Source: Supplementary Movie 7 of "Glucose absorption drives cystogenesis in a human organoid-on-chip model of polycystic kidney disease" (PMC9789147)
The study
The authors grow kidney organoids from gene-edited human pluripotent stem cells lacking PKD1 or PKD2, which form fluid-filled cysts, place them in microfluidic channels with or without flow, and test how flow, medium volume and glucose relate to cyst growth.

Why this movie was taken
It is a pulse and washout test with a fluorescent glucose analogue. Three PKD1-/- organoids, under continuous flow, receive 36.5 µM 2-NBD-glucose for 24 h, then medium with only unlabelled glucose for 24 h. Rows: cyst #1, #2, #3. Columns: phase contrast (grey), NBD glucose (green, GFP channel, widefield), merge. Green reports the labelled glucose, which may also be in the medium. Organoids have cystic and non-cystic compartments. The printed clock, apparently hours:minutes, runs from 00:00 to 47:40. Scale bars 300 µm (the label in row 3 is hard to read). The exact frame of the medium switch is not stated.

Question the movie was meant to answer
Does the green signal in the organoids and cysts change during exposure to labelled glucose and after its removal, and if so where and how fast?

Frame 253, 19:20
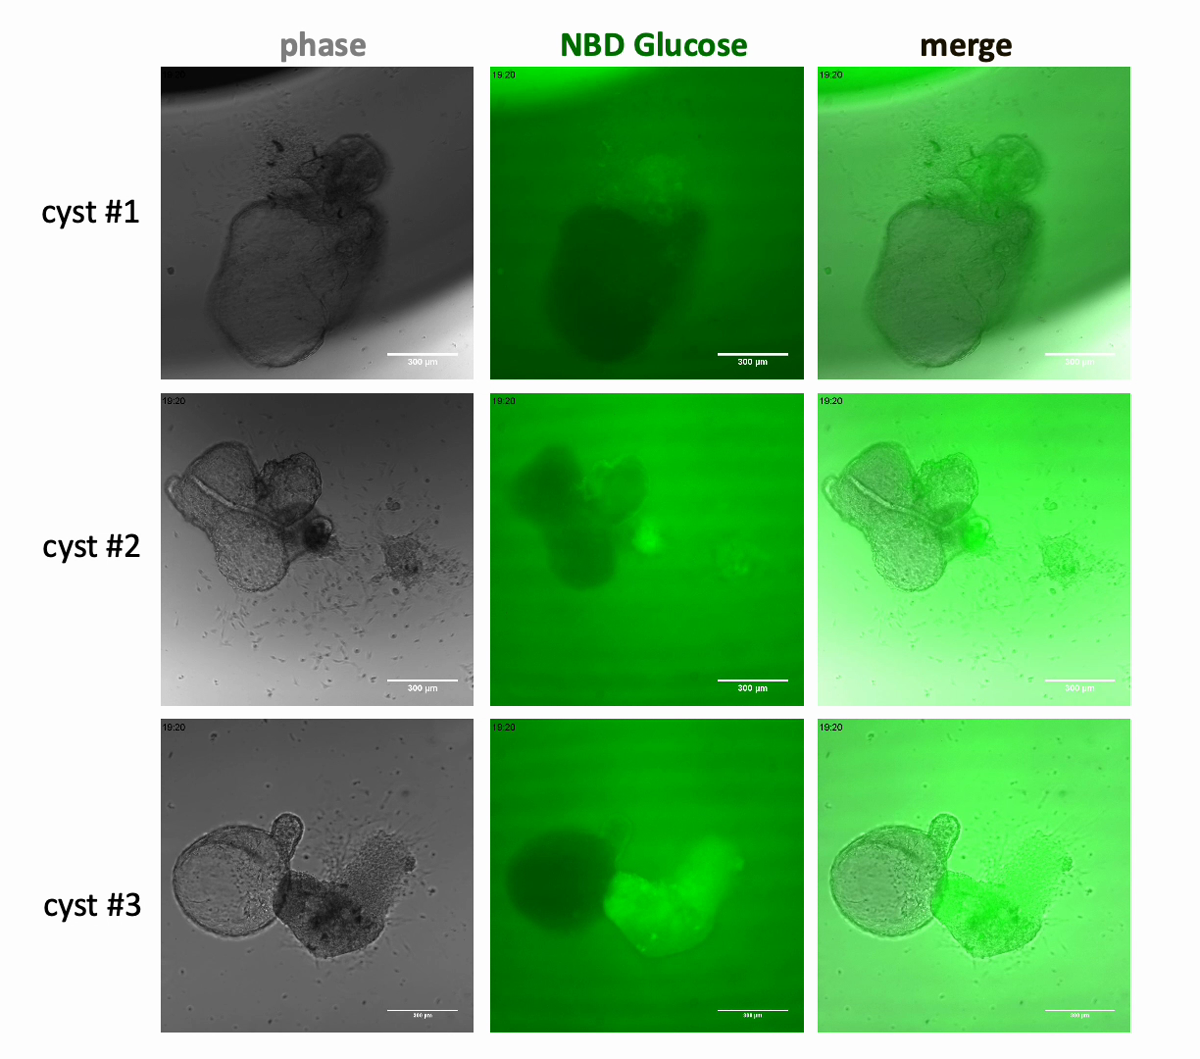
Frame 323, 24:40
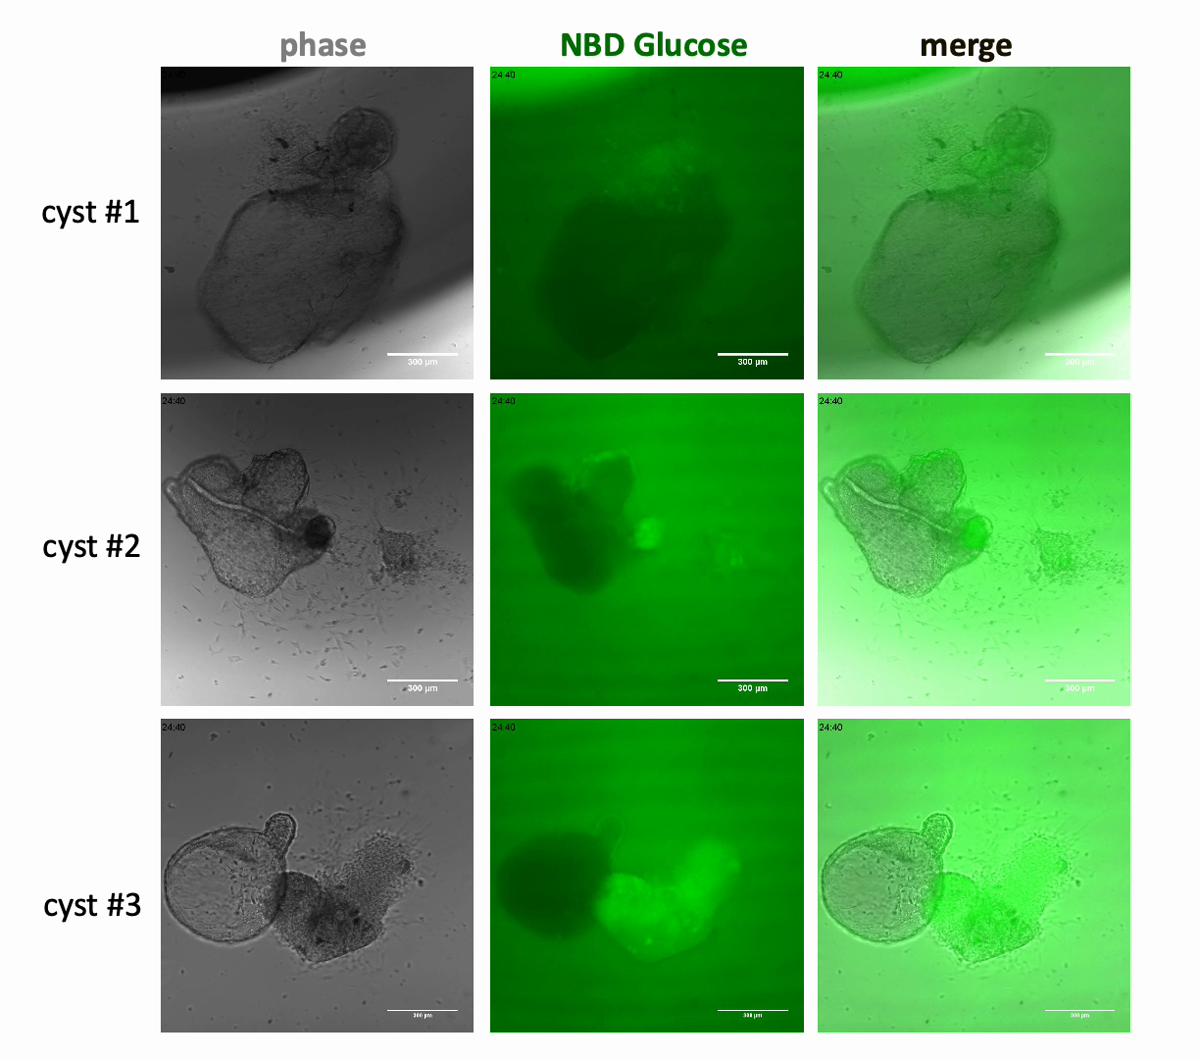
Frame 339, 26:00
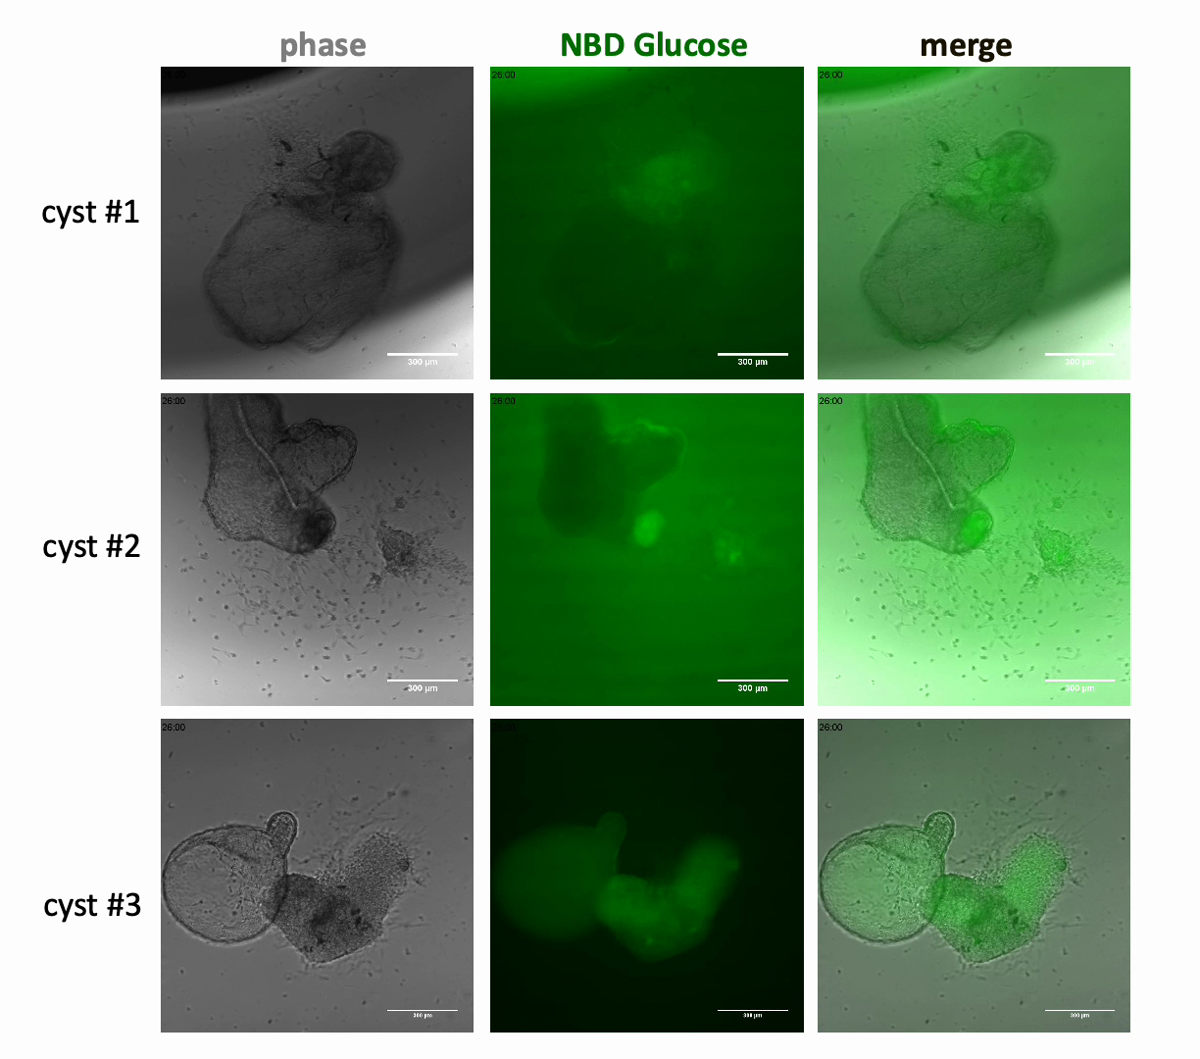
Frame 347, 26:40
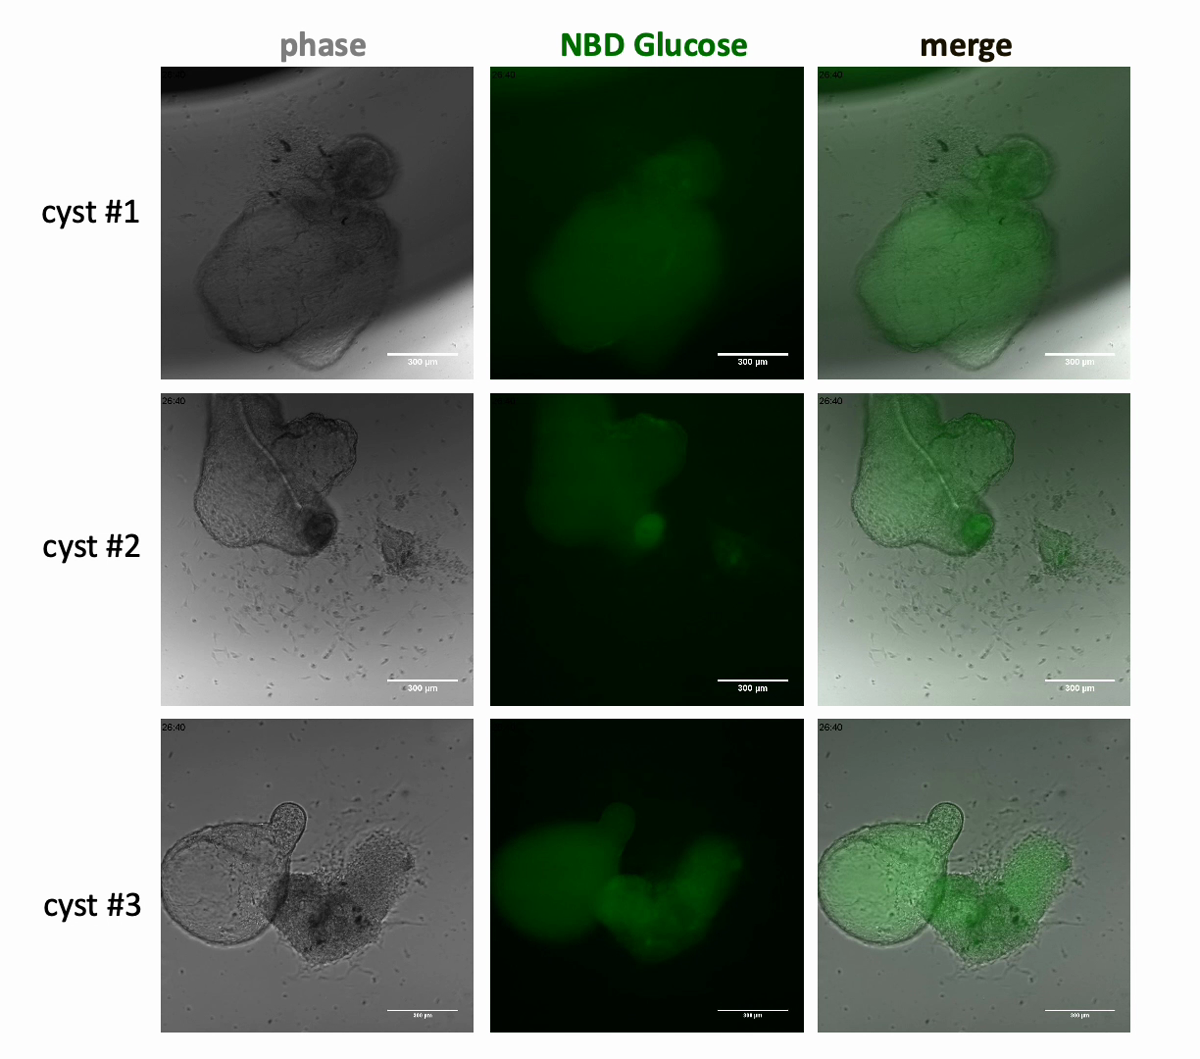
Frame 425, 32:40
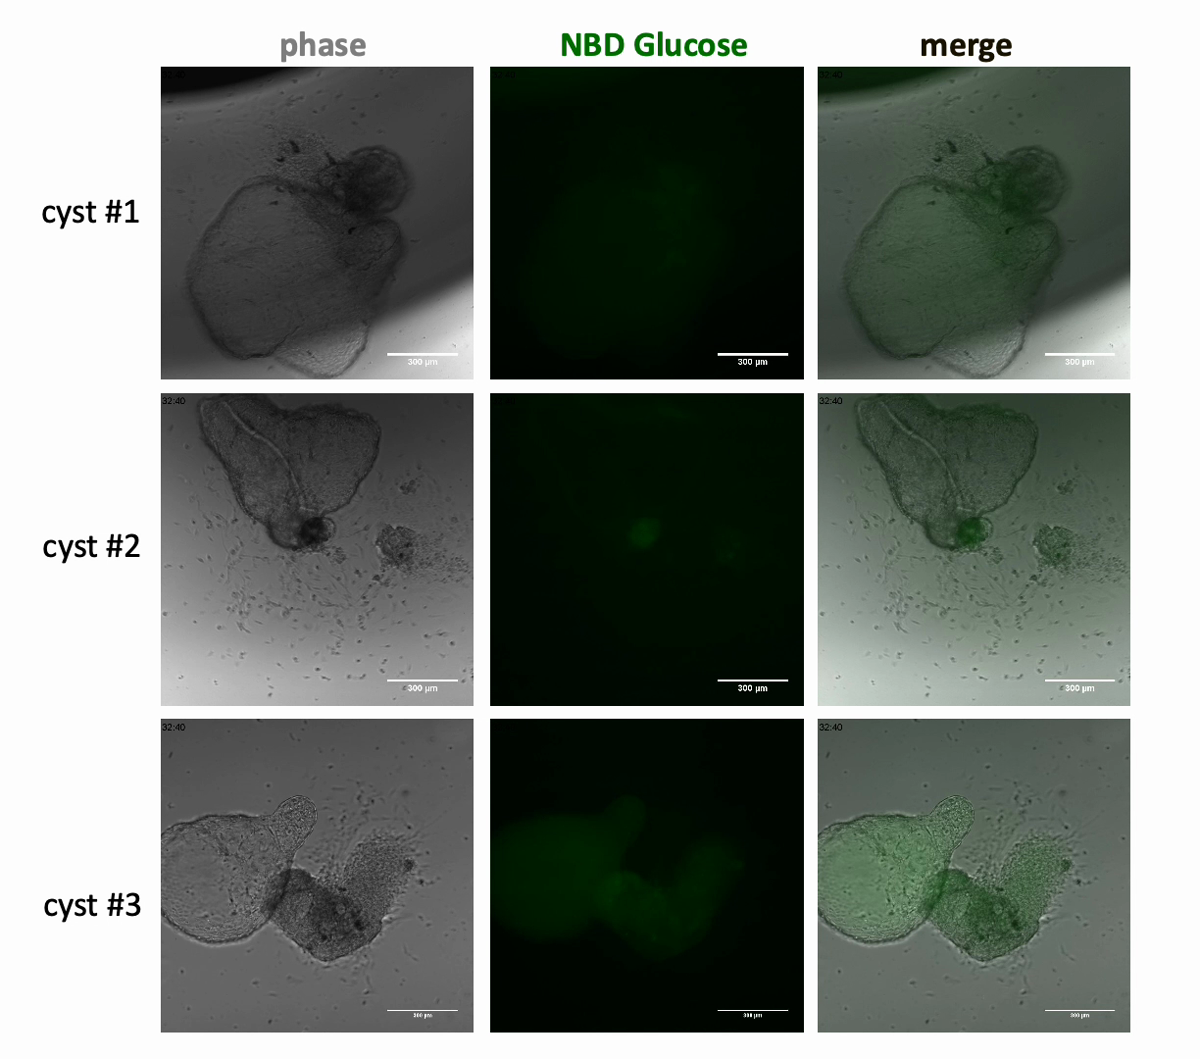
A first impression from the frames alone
Cysts invert from dark silhouettes to glowing bodies when labelled medium leaves, so they had loaded slowly to a sub-medium plateau. Seen: cyst #3 is darker than the medium for the whole pulse. Its signal levels off at about two-thirds of the medium by about 11:20. It then glows above its surroundings within one or two time points of the medium clearing (26:00), as #1 and #2 do by 26:40. Established: widefield light over a cyst includes medium above and below it, so a dark silhouette means less label, not none. Inference: label crossed the wall and stayed at a steady level below the medium. Entry balanced by dilution, export or back-leak would explain a plateau better than slow equilibration still in progress. The washout is what makes the luminal pool visible.

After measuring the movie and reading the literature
Dark kidney cysts glow when labelled sugar leaves
In all three organoids of this movie, fluid-filled cysts look dark while bathed in fluorescent sugar but glow once it is washed away, which shows that the cysts had held label at an apparent level below the outside medium, for a reason the movie cannot settle.

Three of three PKD1-/- cysts in this movie look dark while bathed in 2-NBD-glucose and glow when it is washed out. In #3 the cyst reads 82 against 121 outside at 24:40 and 56 against 8 at 26:20; #1 and #2 cross by 26:20 and are clearly brighter by 26:40. The cyst signal fades smoothly while the medium collapses, so this is not a display change. The flat two-thirds plateau that the reader described belongs to #3 only: #1 peaks at 0.88 and falls as it swells, and #2 wanders.

The untested parts come first. Nothing here separates wall from lumen, and there is no inert tracer or inhibitor. My profile test turned out weak: a blurred shell fits almost as well as a filled ball, and also fits the dark silhouette, which must be a filled shape. Movie 8's cyst does not repeat the inversion: it is already level with the medium before washout (ratio 1.04-1.07), then glows and clears within about an hour. Movies 5 and 6 show dark cysts but have no washout.

The optical reading is nevertheless plain. Channels are 0.4 mm high, so a large cyst displaces much of the bright medium; when the medium clears, label held in lumen and wall is uncovered. A debris rod in Movie 8 never glows. The paper's confocal section shows a dim lumen within a brighter wall, and its text reports luminal label.

Was the level below the medium? The step at the switch suggests 0.52-0.72 of medium in #3, 0.65-0.92 in #1 and 0.35-0.73 in #2, if brightness per molecule is equal. In #3, unfinished filling is unlikely: it fits poorly (rms 8.6) and washout takes only 8 h. Cyst #3 grew about 3.6-fold in volume, and label-free inflow would account for the level (rms 4.4). But models with full-label inflow or no growth fit as well if luminal label is simply dimmer. Across cysts, dilution predicts that fast exchangers sit closest to medium, yet #2 clears fastest of the three and has the lowest estimate. Dilution is therefore a possible cause in #3, not a general one.

The source paper already states loading of the lumen and rapid release, and plots lower signal inside at 5 h under flow. What is left as new is modest: the inversion in numbers, washout times that differ between cysts, and an approximate sub-medium level. Label entry is also not proof of glucose transport. An inert tracer with optical sectioning would settle the matter.

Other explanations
1. Glow only in the wall. For: bright wall by confocal, rims in #2 and Movies 6 and 8, shell fits once blur is free. Against: paper reports luminal label, bud dimmer than main cyst. As sole source 0.12; as a share of the glow 0.85.
2. Filling still in progress. For: slow uptake fit in #3 (5.6 h); swelling adds shading that can hide continued filling. Against: rms 8.6 v 4.4, and it needs about 30 h against 8 h in washout. 0.12.
3. Fewer photons per molecule in the lumen (metabolism, bleaching, environment, cell shading). For: fits equally well and could apply to all three. Against: nothing measured. 0.35 as main cause.
4. Export or asymmetric back-leak. For: #2 clears fast yet stays low. Against: no inhibitor or tracer test. 0.2.
5. Display or splice artefact. Against: clock and scale bar continuous, cyst signal smooth, debris control. 0.02.

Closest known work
Nearest, opened: PMC9789147 (the source; passages and figures). Same: these cysts, luminal label, lower signal inside than outside at 5 h, loss on washout. Left as new: numbers for the inversion, washout time per cyst, and the estimate of a sub-medium level.
PMC8347119 (passages read): 2-NBDG through mouse proximal tubules in vivo over seconds to minutes; no closed cysts, no plateau.
PMC7116014 (passages read): 2-NBDG labelling of T cells is not blocked by transporter inhibitors, so entry need not mean glucose transport; different cells.
PMC9889654 (opened, searched for NBD, no match): apical-out intestinal organoids.
PMC9079111 (abstract only): dye permeability assay for organoid lumens.

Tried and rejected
Display rescaling or splice (rejected). Sphere against shell profile: first looked decisive at fixed blur, but with blur free the shell fits nearly as well and also fits the known filled silhouette, so I withdrew it as a test. Full-label inflow at full brightness (rms 13.7) and slow filling without growth (rms 8.6): poor fits. A five-parameter fit (rms 3.5) is not identifiable. All simple fits overshoot the early rise in #3 (a check plot). Kinetic models for #1 and #2 not attempted: they move, fold and change size; the #1 area measure is unreliable around the crossing. Seven literature searches found no closer report.

